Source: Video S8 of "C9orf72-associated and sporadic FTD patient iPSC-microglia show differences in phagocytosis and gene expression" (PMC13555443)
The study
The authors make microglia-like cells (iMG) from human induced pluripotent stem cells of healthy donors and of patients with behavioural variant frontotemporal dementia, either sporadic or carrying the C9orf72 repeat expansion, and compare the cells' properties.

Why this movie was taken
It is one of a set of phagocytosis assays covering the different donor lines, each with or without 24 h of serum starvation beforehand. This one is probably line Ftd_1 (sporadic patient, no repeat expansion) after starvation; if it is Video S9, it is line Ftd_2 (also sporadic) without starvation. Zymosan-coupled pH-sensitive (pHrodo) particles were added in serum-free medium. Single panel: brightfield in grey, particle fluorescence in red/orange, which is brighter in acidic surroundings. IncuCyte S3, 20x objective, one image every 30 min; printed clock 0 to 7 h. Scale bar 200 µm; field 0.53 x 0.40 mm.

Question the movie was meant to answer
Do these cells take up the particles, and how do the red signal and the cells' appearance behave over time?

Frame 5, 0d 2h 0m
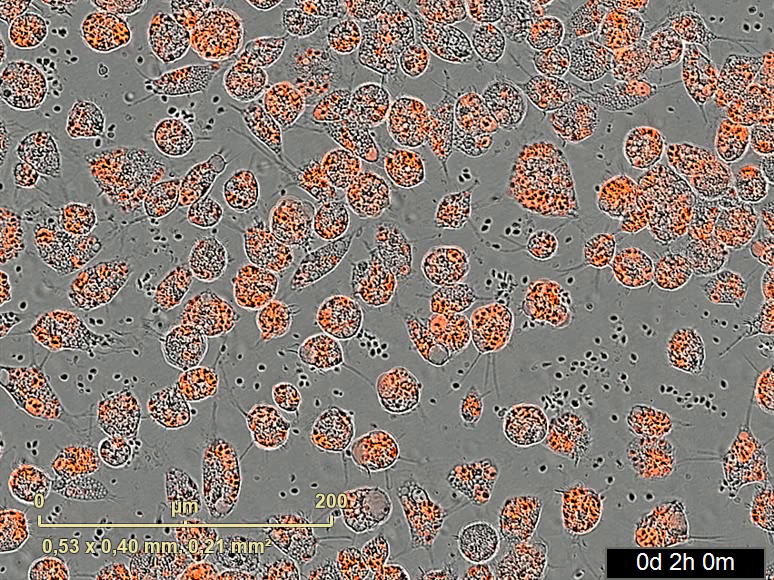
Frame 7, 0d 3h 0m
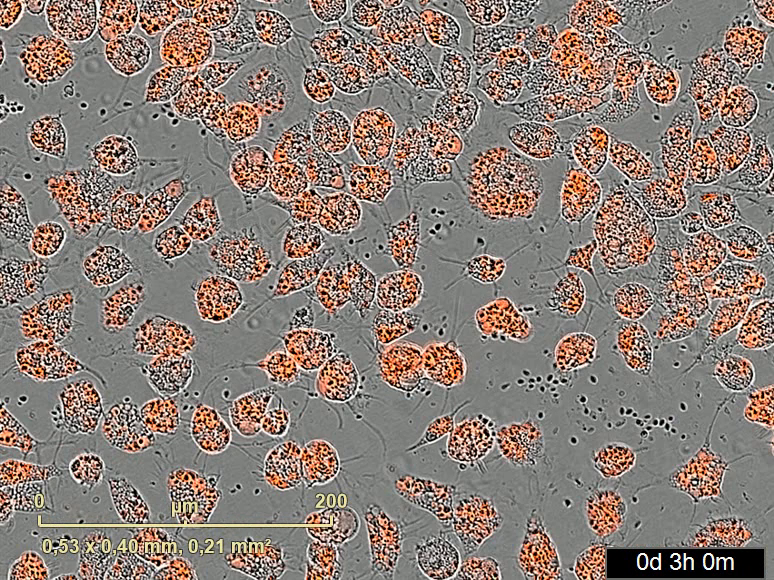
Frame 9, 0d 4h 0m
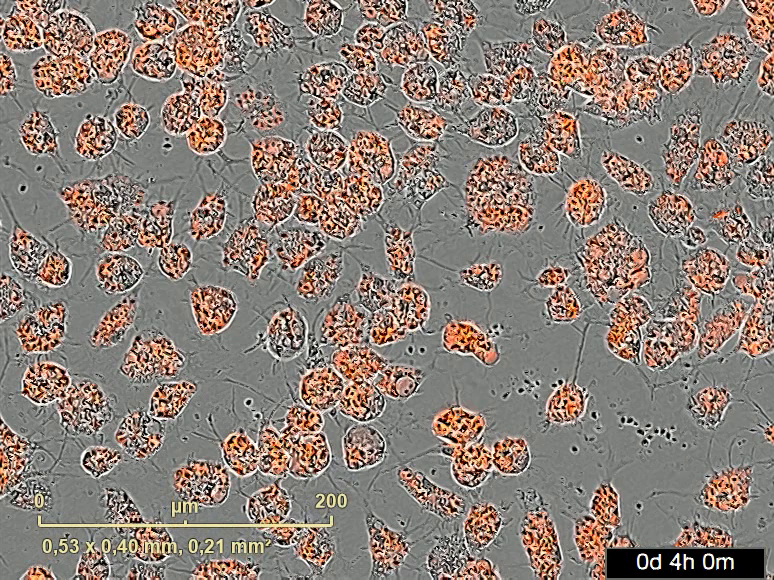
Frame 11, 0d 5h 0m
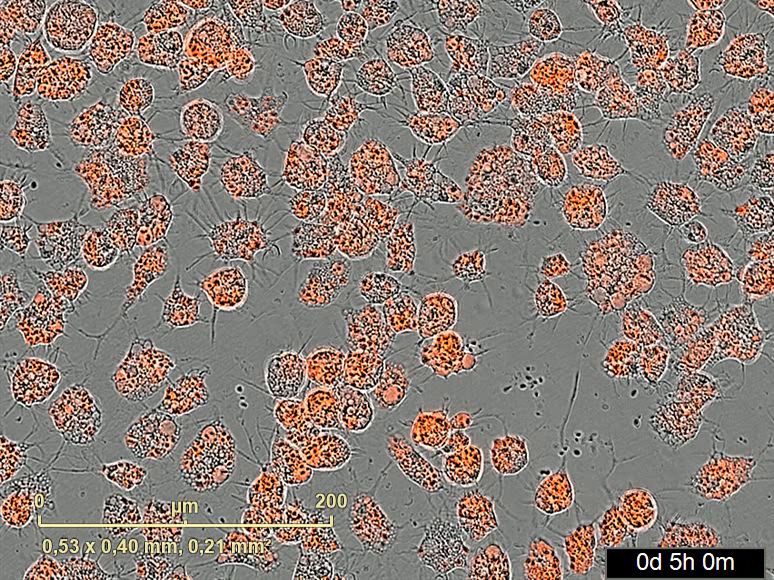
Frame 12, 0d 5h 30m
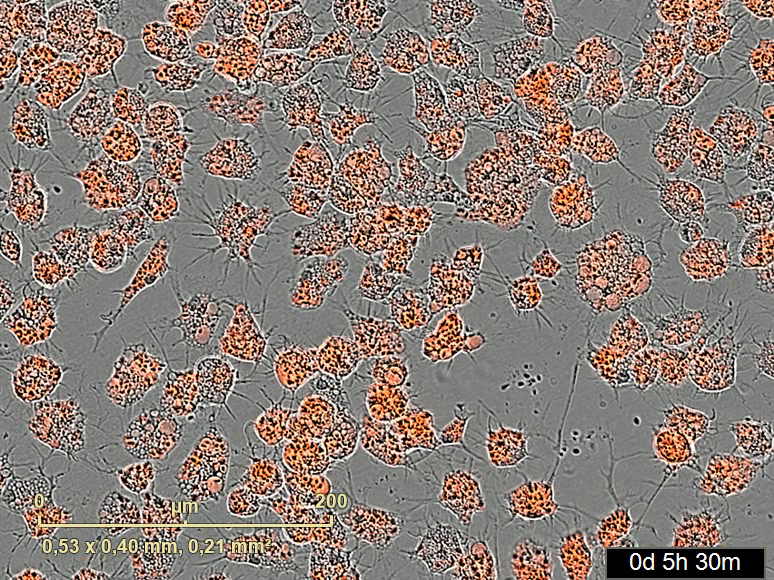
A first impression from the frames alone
A clear vacuole fills late with acidic signal. A large clear vacuole, probably the same one throughout, lacks label at 2 h, is pale around 3 h 30 min to 4 h, and is evenly bright at 5 h, after most uptake is over. The label has no particle-like texture, so the vacuole probably received soluble dye or dye-bearing fragments from phagolysosomes. Acidification alone would not suffice unless labelled material was already inside. A late delivery route separate from uptake would mean that pHrodo signal can rise without new eating.

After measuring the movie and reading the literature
A clear vacuole gradually fills with red label
In one particle-stuffed microglia-like cell, a clear 11 µm bubble turned from almost colourless to strongly red over about 90 minutes, perhaps because compartments holding eaten yeast particles merged with it.

What could not be tested comes first. These movies have no second, pH-insensitive dye, no z-stacks and only one image per 30 minutes, so how label entered the vacuole is inference.

The observation itself holds. A smooth disc about 11 µm wide in the central cluster has a red-minus-blue value of 8 at 2 h, about 20 from 2.5 to 3.5 h, then 55, 79 and 120 at 4, 4.5 and 5 h. A second mask agrees, though it is uneven before 3.5 h. Background and the bulk of cell signal stay flat over the rise, so display scaling is not the cause. The signal is centred on the disc and falls around it. Identity is secure from 3.5 to 5 h and only probable back to 2 h, because the clump moves and partly hides the vacuole.

One point needs correcting. Two dark bodies of zymosan size appear in or at the edge of the vacuole at 4 h, when the signal first jumps. That frame is poorly compressed, but similar bodies remain later. The label is therefore not purely particle-free, and merging of whole phagosomes becomes the likeliest source (about 0.6).

Strong filling was seen in 1 of 8 vacuoles that I picked and tracked. Three rose partly and stayed pale, one already red rose further, one was flat and two lost signal. In mmc9, probably the same line unstarved, one pale vacuole rose from 10 to 45 and another cell held dark particles in a bright lumen. Strong filling was found in 0 of 5 other movies, but four were only scanned whole-field and the detector failed on the known vacuole. Nothing follows about disease, line or starvation.

Several results weigh against a broad reading. The slow rises fit gradual acidification or haze as well as fusion; the rounded profile allows blur; and average red in this field is flat after 3.5 h. Late delivery raising total signal without new eating is thus not shown here.

The paper does not describe the event. Its Figure 6 shows red area slowing after 3 h while intensity climbs, which one vacuole cannot explain. The nearest opened paper describes phagosome cargo collecting in the gastrosome of human stem-cell-derived microglia; Dictyostelium shows vacuole-phagosome mixing. What remains new is a single zymosan example in culture. Minute-scale imaging with a pH-insensitive second dye would decide it.

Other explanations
1. Late acidification of dye already inside (about 0.2; could accompany fusion). For: lumen above background before the rise (8-21), pH-sensitive dye, slow rise in three pale vacuoles. Against: about sixfold gain after f8 with dark bodies appearing at the same time. Not excluded.

2. Out-of-focus light from particles above or below, including the two dark bodies (about 0.15). For: single-plane overlay, rounded profile. Against: peak stays on the disc over three frames while the surrounding ring stays at 28-38. Not excluded.

3. Two different vacuoles: about 0.02 for f8-f11; about 0.2 for the link f5 to f8.

4. Overlay scaling, focus or compression: about 0.02. Background and percentiles are flat; f9 is degraded but f10-f11 continue the rise.

5. The disc is a nucleus: about 0.01 here; more possible for the persistently pale discs.

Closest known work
Nearest opened: PMC13250125 (passages), human iPSC-derived microglia in zebrafish brain; cites zebrafish live imaging in which phagosomes fuse with one electron-lucent compartment, the gastrosome. Same: phagosome cargo gathering in a large clear compartment of microglia. Differs: dying neurons in vivo, lipid-rich. Left as new: one vacuole gaining zymosan pH-dye signal over about 90 min in culture.

PMC13143211 (opened, passages): Dictyostelium macropinosomes fuse with phagosomes, PIKfyve-dependent. Same: content mixing. Differs: amoeba, minutes after uptake, dextran moving into the phagosome.

PMC9163141 (abstract only): macrophages release soluble phagolysosome content outside the cell; supports soluble cargo, not this destination.

PMC7946854 (abstract only): review of phagosome-lysosome fusion.

PMC1988836 (title and opening only): massive vacuoles after Cryptococcus infection.

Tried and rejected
Two automatic vacuole detectors mostly picked background gaps between processes; the second missed the known vacuole in f8, f10 and f11, so their counts are not used. Two manual giant-cell points at f14 fell outside cells (3 and -4) and are discarded. My first claim that other vacuoles 'stay pale' as a control is withdrawn: they rose two- to fourfold. Folders in /data that I did not open are not used as evidence.

